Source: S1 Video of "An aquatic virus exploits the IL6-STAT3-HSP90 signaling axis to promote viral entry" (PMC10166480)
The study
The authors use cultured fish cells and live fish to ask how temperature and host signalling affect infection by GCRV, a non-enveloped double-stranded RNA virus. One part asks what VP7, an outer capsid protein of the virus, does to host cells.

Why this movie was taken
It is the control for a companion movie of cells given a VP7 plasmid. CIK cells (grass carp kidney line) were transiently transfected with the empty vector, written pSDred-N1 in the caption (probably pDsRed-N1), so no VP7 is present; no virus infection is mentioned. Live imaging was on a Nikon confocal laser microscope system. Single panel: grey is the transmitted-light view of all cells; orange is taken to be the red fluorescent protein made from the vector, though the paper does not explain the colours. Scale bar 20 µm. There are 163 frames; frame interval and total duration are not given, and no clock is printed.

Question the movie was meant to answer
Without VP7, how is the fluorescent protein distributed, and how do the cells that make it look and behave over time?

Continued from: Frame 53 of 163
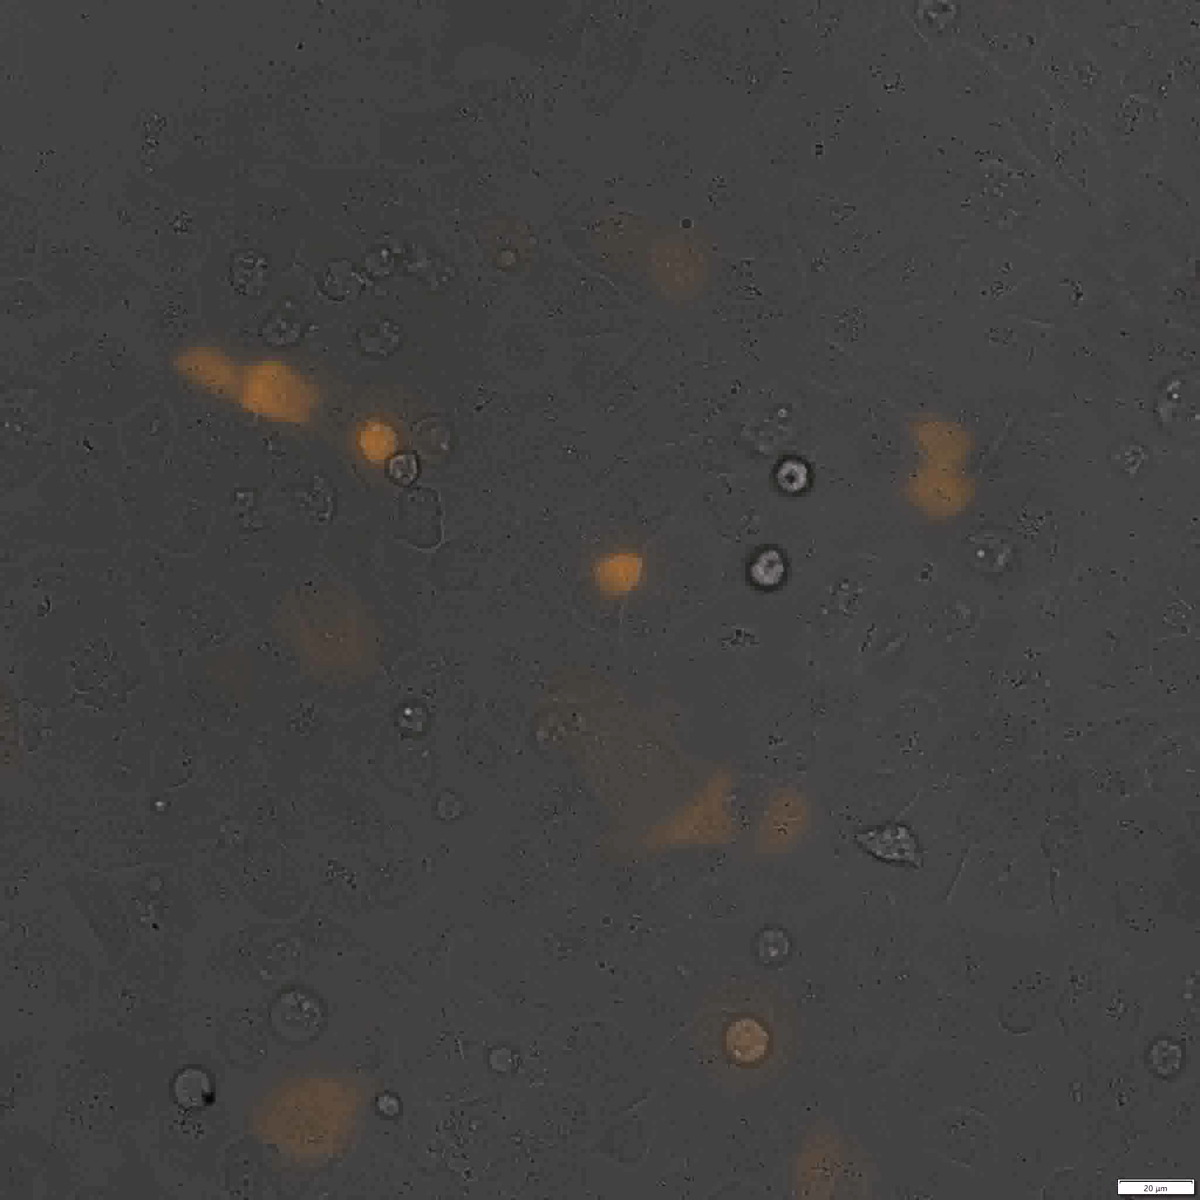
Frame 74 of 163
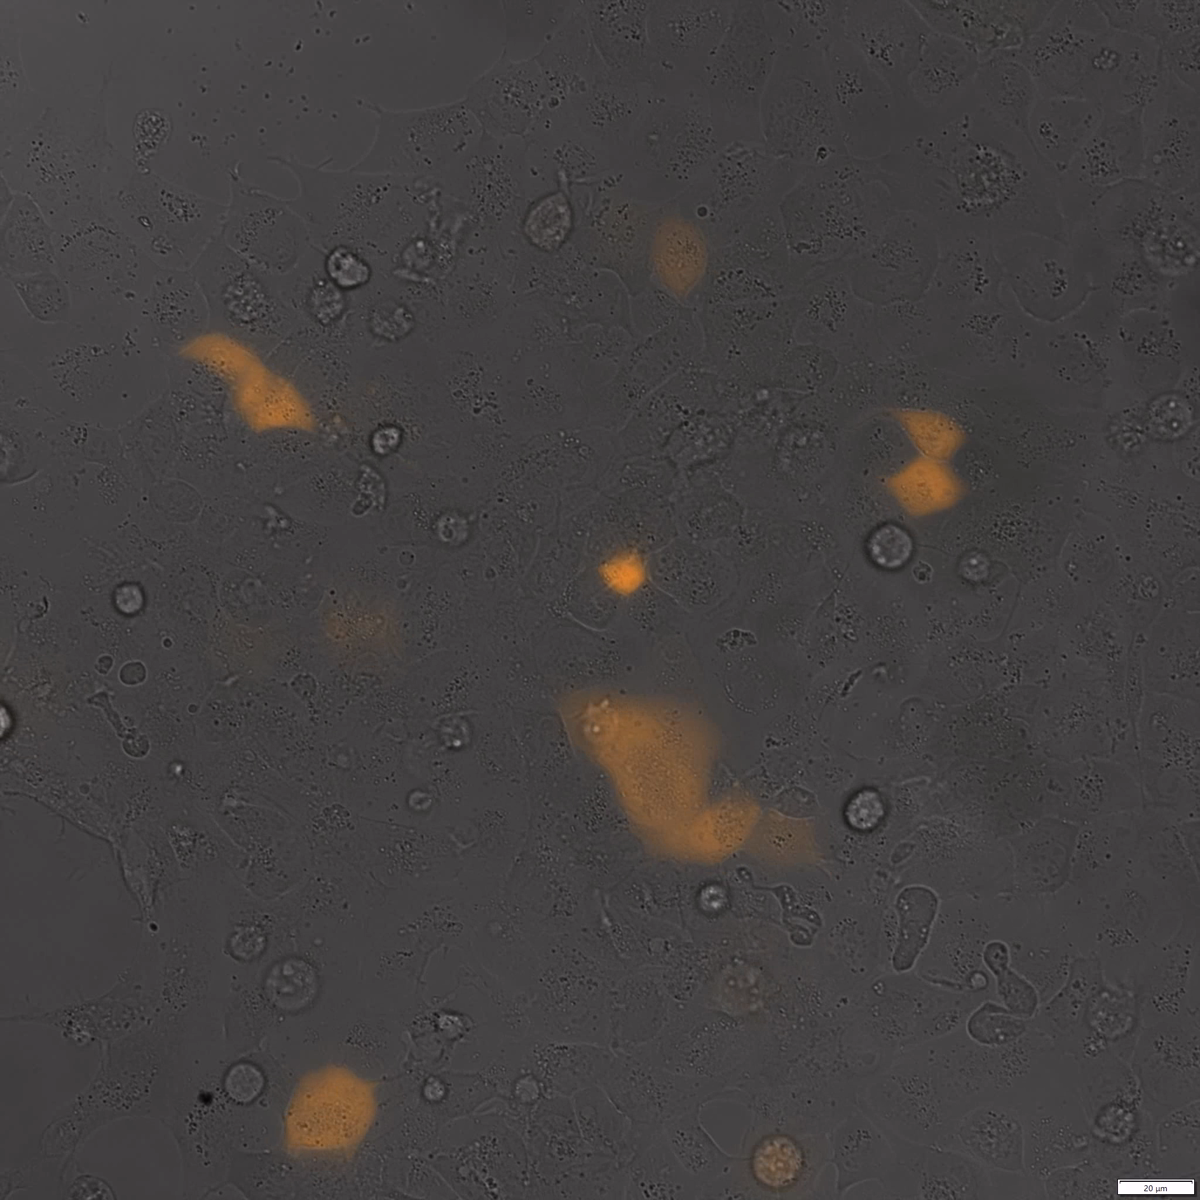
Spread CIK cells keep accumulating DsRed, while rounded expressing cells lose it. The broad, faint cell in the lower centre brightens several-fold without giving up its flat shape. Its sudden steps coincide with sharpening across the whole image, so only the overall rise reports the cell. The lower-left cell and right-hand pair also brighten, with diffuse signal, but the faint left-hand patch barely gains, so continued synthesis and chromophore maturation probably contribute. The right-hand lobes now meet at a narrow waist, favouring two adjoining cells.

The survivor of the two rounded cells drifts toward the left pair, dims and turns granular, then disappears, leaving small fragments. Near the bottom, one round cell holds its signal for a long while and then becomes a granular remnant within a few frames, while a neighbouring flat patch gives way to a round cell that later pales. Repeated loss suggests membrane failure and protein leakage, although death is not directly marked. The compact central cell keeps its signal, so contraction does not immediately bring loss.

The unlabelled cell I thought was respreading rounds up again, so its recovery was at most temporary.

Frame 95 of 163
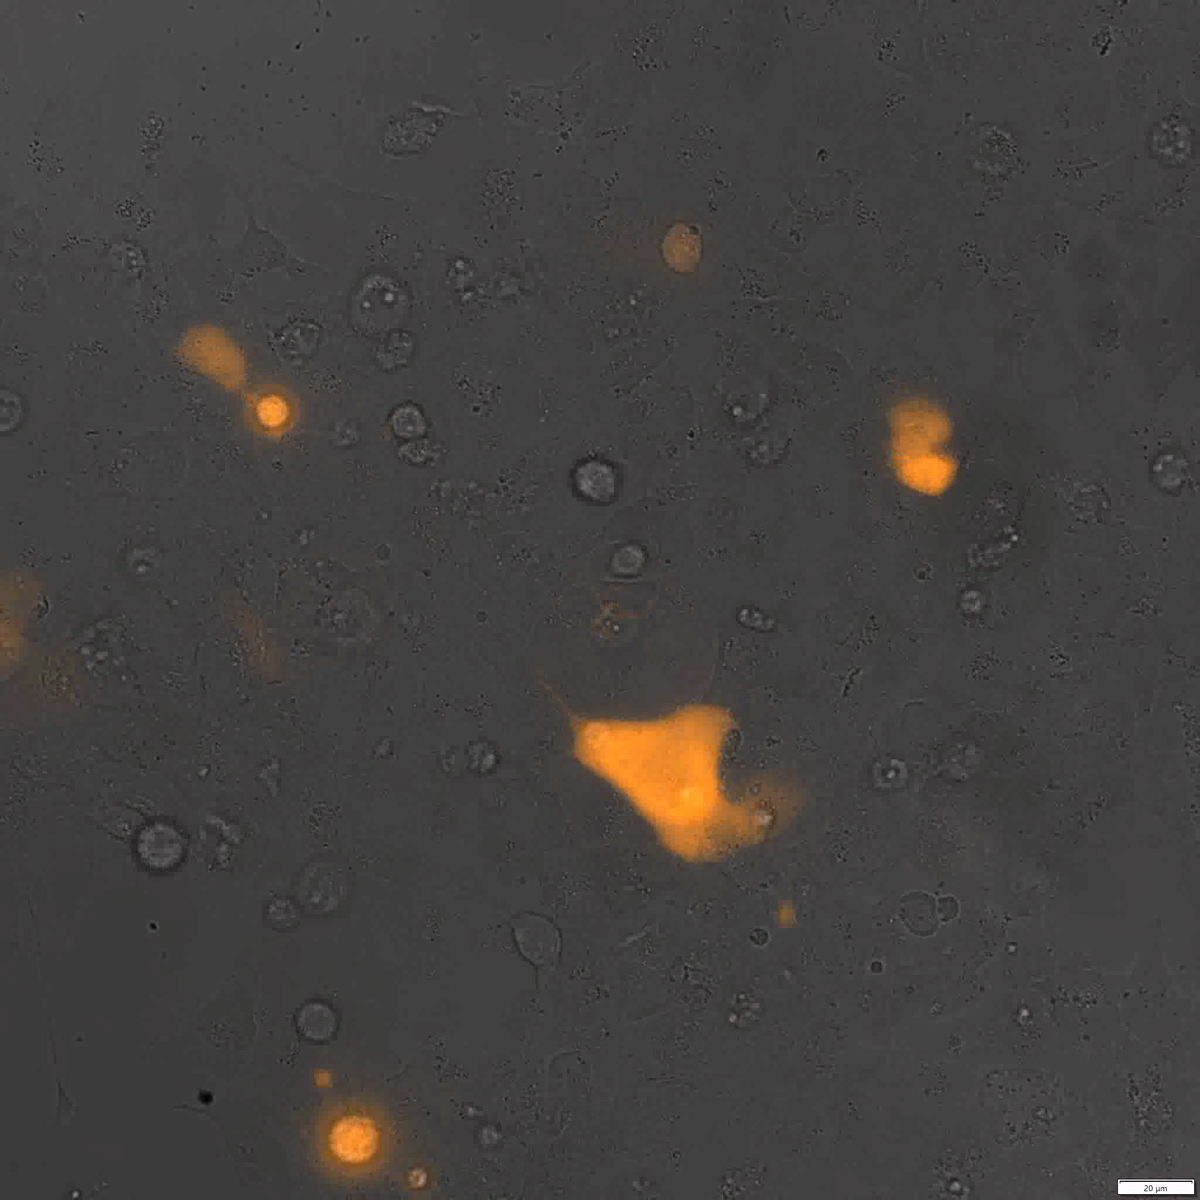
Rounding spreads through the DsRed-expressing CIK cells, and several then lose their protein, so collapse without VP7 is now common here. The lower-left cell keeps its flat shape, then blebs along one edge and pulls in within a few frames to a bright sphere about 18 µm across. It leaves labelled tags where its corners had been and a dimmer attached lobe, or small second cell, which shrinks to fragments resembling apoptotic bodies. The faint left-hand cell rounds early, pales over about ten frames while still round, then becomes a granular remnant, as if protein leaked out before the outline collapsed. The compact central cell becomes spherical, holds its signal for some time, then loses it within a few frames, leaving faint debris; membrane rupture fits best. The round cells at the bottom disappear too.

Late on, one member of the left pair balls up while the other stays spread, which settles that they are two cells. The right-hand pair draws in and brightens, partly by thickening.

The broad central cell brightens steadily while spread, so accumulation and probably slight contraction act together; its edge turns concave at the end. Round bodies are seen to settle on it, and show as bright spots. Beside the right-hand pair an unlabelled round cell swells into a pale balloon and gives way to granular fragments, so DsRed is not the sole stress.

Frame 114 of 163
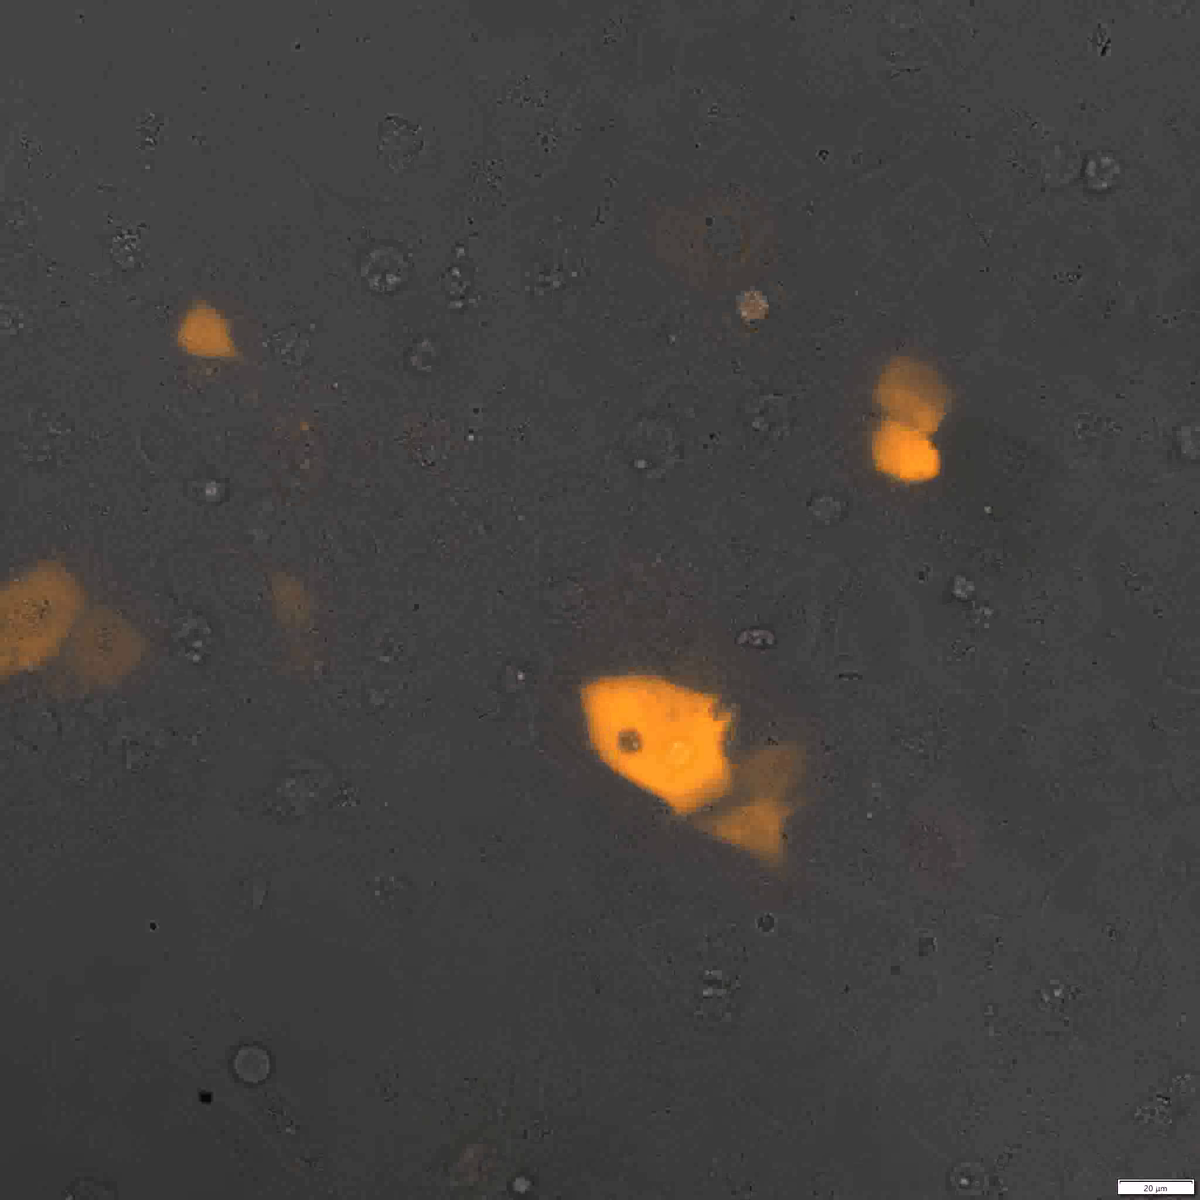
Loss of DsRed follows rounding in several CIK cells, while those still spread keep or gain it. The lower-left sphere stays bright for a while, roughly halves its signal in one frame, vanishes in the next and leaves a pale granular remnant nearby. The balled-up member of the left pair dims for several frames but keeps most of its total signal, then loses nearly all of it within two frames, leaving speckled fragments. Membrane rupture fits both endings; the earlier dimming could be slow leakage or drift out of focus. Its partner contracts but stays bright. The round cell in the upper sheet shrinks, turns granular and drifts away, and a faint flat patch appears near its old position.

The broad central cell draws in its thin process and fills out its concave edges, becoming a polygon with little change in area (about 900 to 950 µm²). Its signal reaches the top of the display range, so further accumulation cannot be read. The dimmer area at its edge now separates as at least one neighbouring cell, so I had merged them. At frame 106 a round, DsRed-excluding spot about 7 µm wide replaces one of the bright spots where a round body had lain, and it persists. The cell may be engulfing that body, as epithelial cells can do with dying neighbours (PMC5712531); indentation by the body or a new vacuole is also possible.

At the left margin, two flat expressing cells brighten, so accumulation probably continues without VP7.

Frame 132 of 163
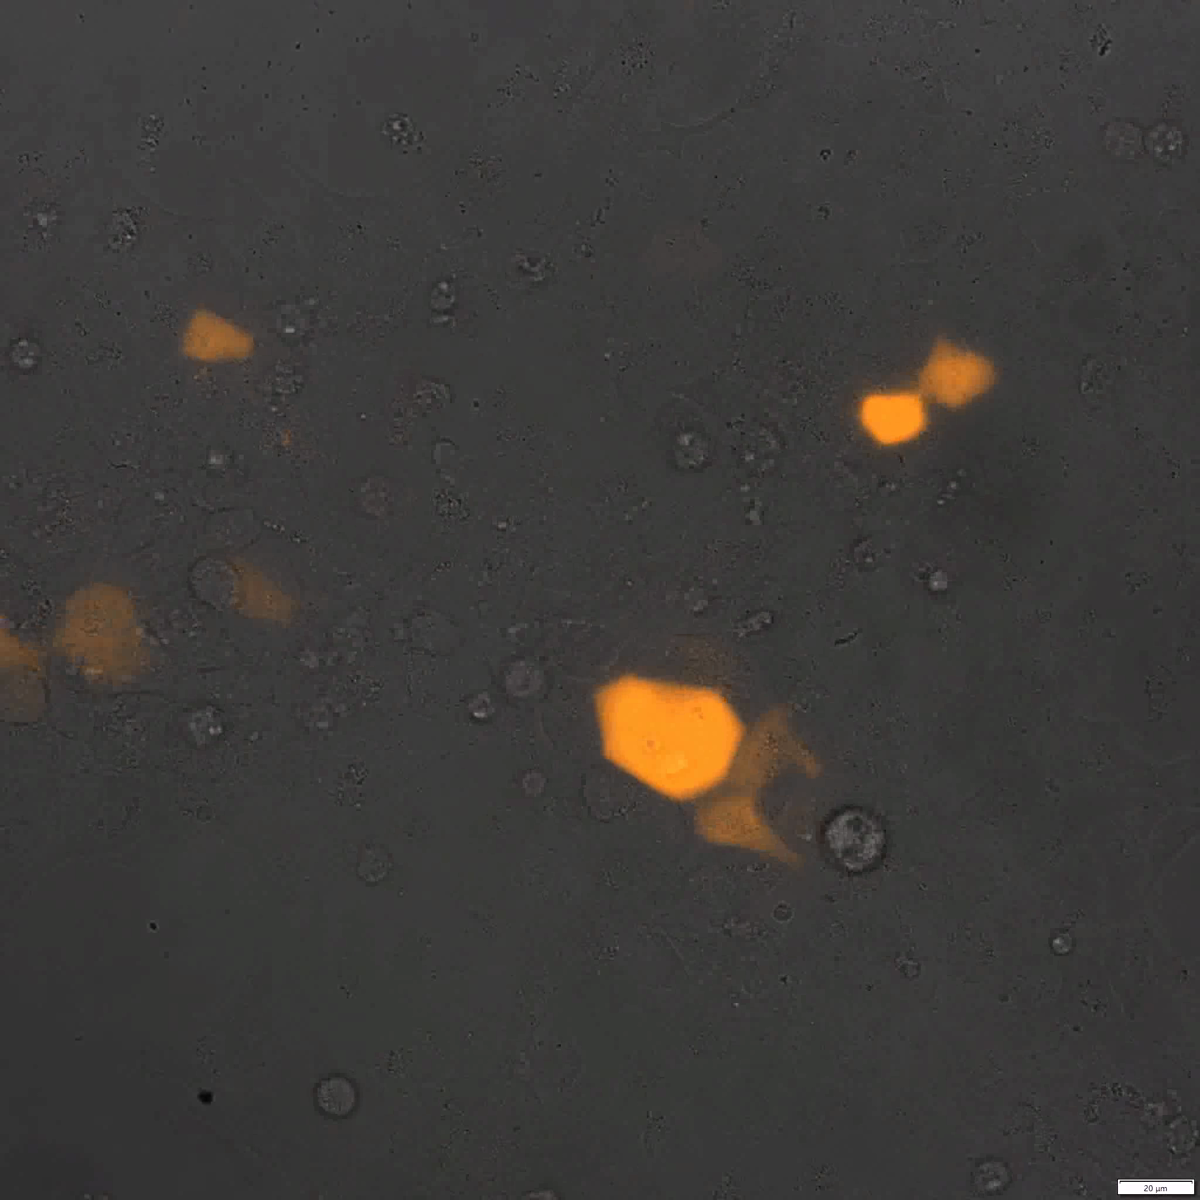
The surviving DsRed-expressing CIK cells keep their protein and change shape actively, so contraction does not commit a cell to death. The right-hand pair slides past each other, their broad contact narrowing to a corner while both stay bright; the lower cell passes through wedge and concave forms before becoming compact. Adhesion turnover and actomyosin pulling probably drive this, without division. The left pair's remaining member rounds, then regains corners and holds its signal.

The central cell's DsRed-free spot shrinks from about 7 to 3 µm within two frames and then fades to a small dot, while the cell stays intact. An engulfed body being broken down or compacted would look like this, but so would a vacuole that empties or a body that lifts off the cell. Straight edges suggest cortical tension. Its faint neighbours develop a concave margin, beside which a large unlabelled round cell appears late, by rounding or arrival.

The small granular cell in the upper sheet loses its signal, and the faint patch nearby fades. At the left margin, the brighter cell slips out of view while its neighbour brightens.

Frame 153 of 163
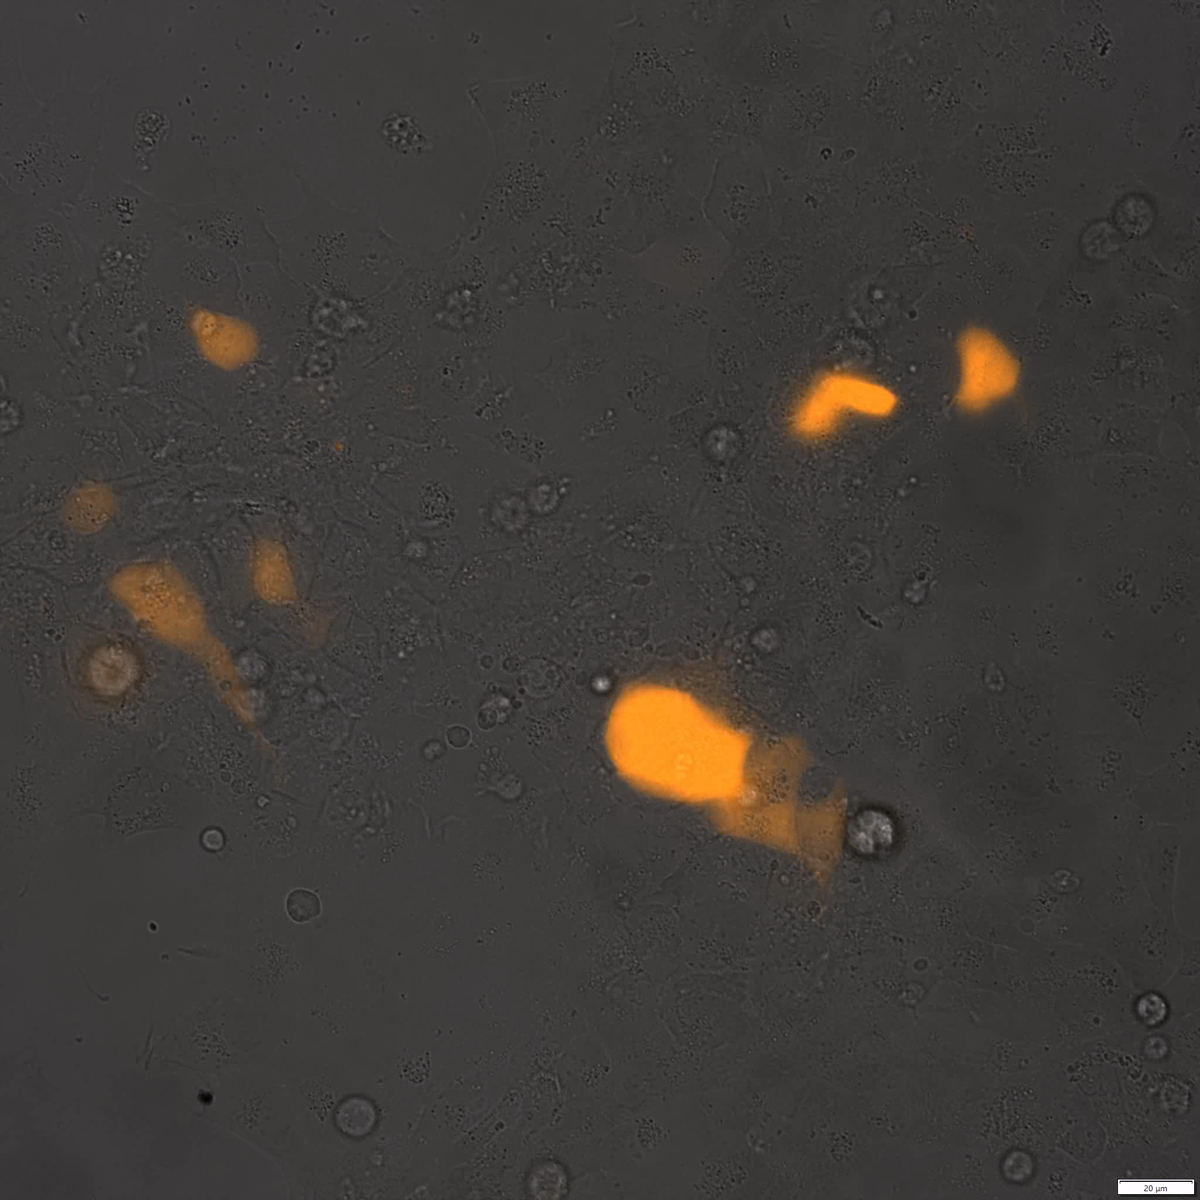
Two CIK cells that had clung together now part, which shows that DsRed-expressing cells can still break contacts and remodel without VP7. The right-hand pair first loses its corner contact, then the gap widens to roughly 15 µm. The left member elongates and late on bends, putting out a blurred arm that probably lies out of focus; its partner turns concave on the facing side. Both stay bright, so leakage is unlikely. Cell-cell adhesion turnover and actomyosin pulling probably drive this, though passive drift may contribute.

The central cell rounds its free margin but keeps a straight border with its faint neighbours. Much of the concave gap beside them is taken up by a third, fainter cell that becomes visible there as it gains signal, so accumulation as well as spreading closes the gap. The large unlabelled round cell swings away and back, so it is only loosely held.

At the left, a broad expressing cell rapidly draws out a long tail, perhaps as it migrates or retracts. The faintly labelled cell at the margin becomes round and refractile, and a small faint cell emerges above it by accumulating protein or entering focus.

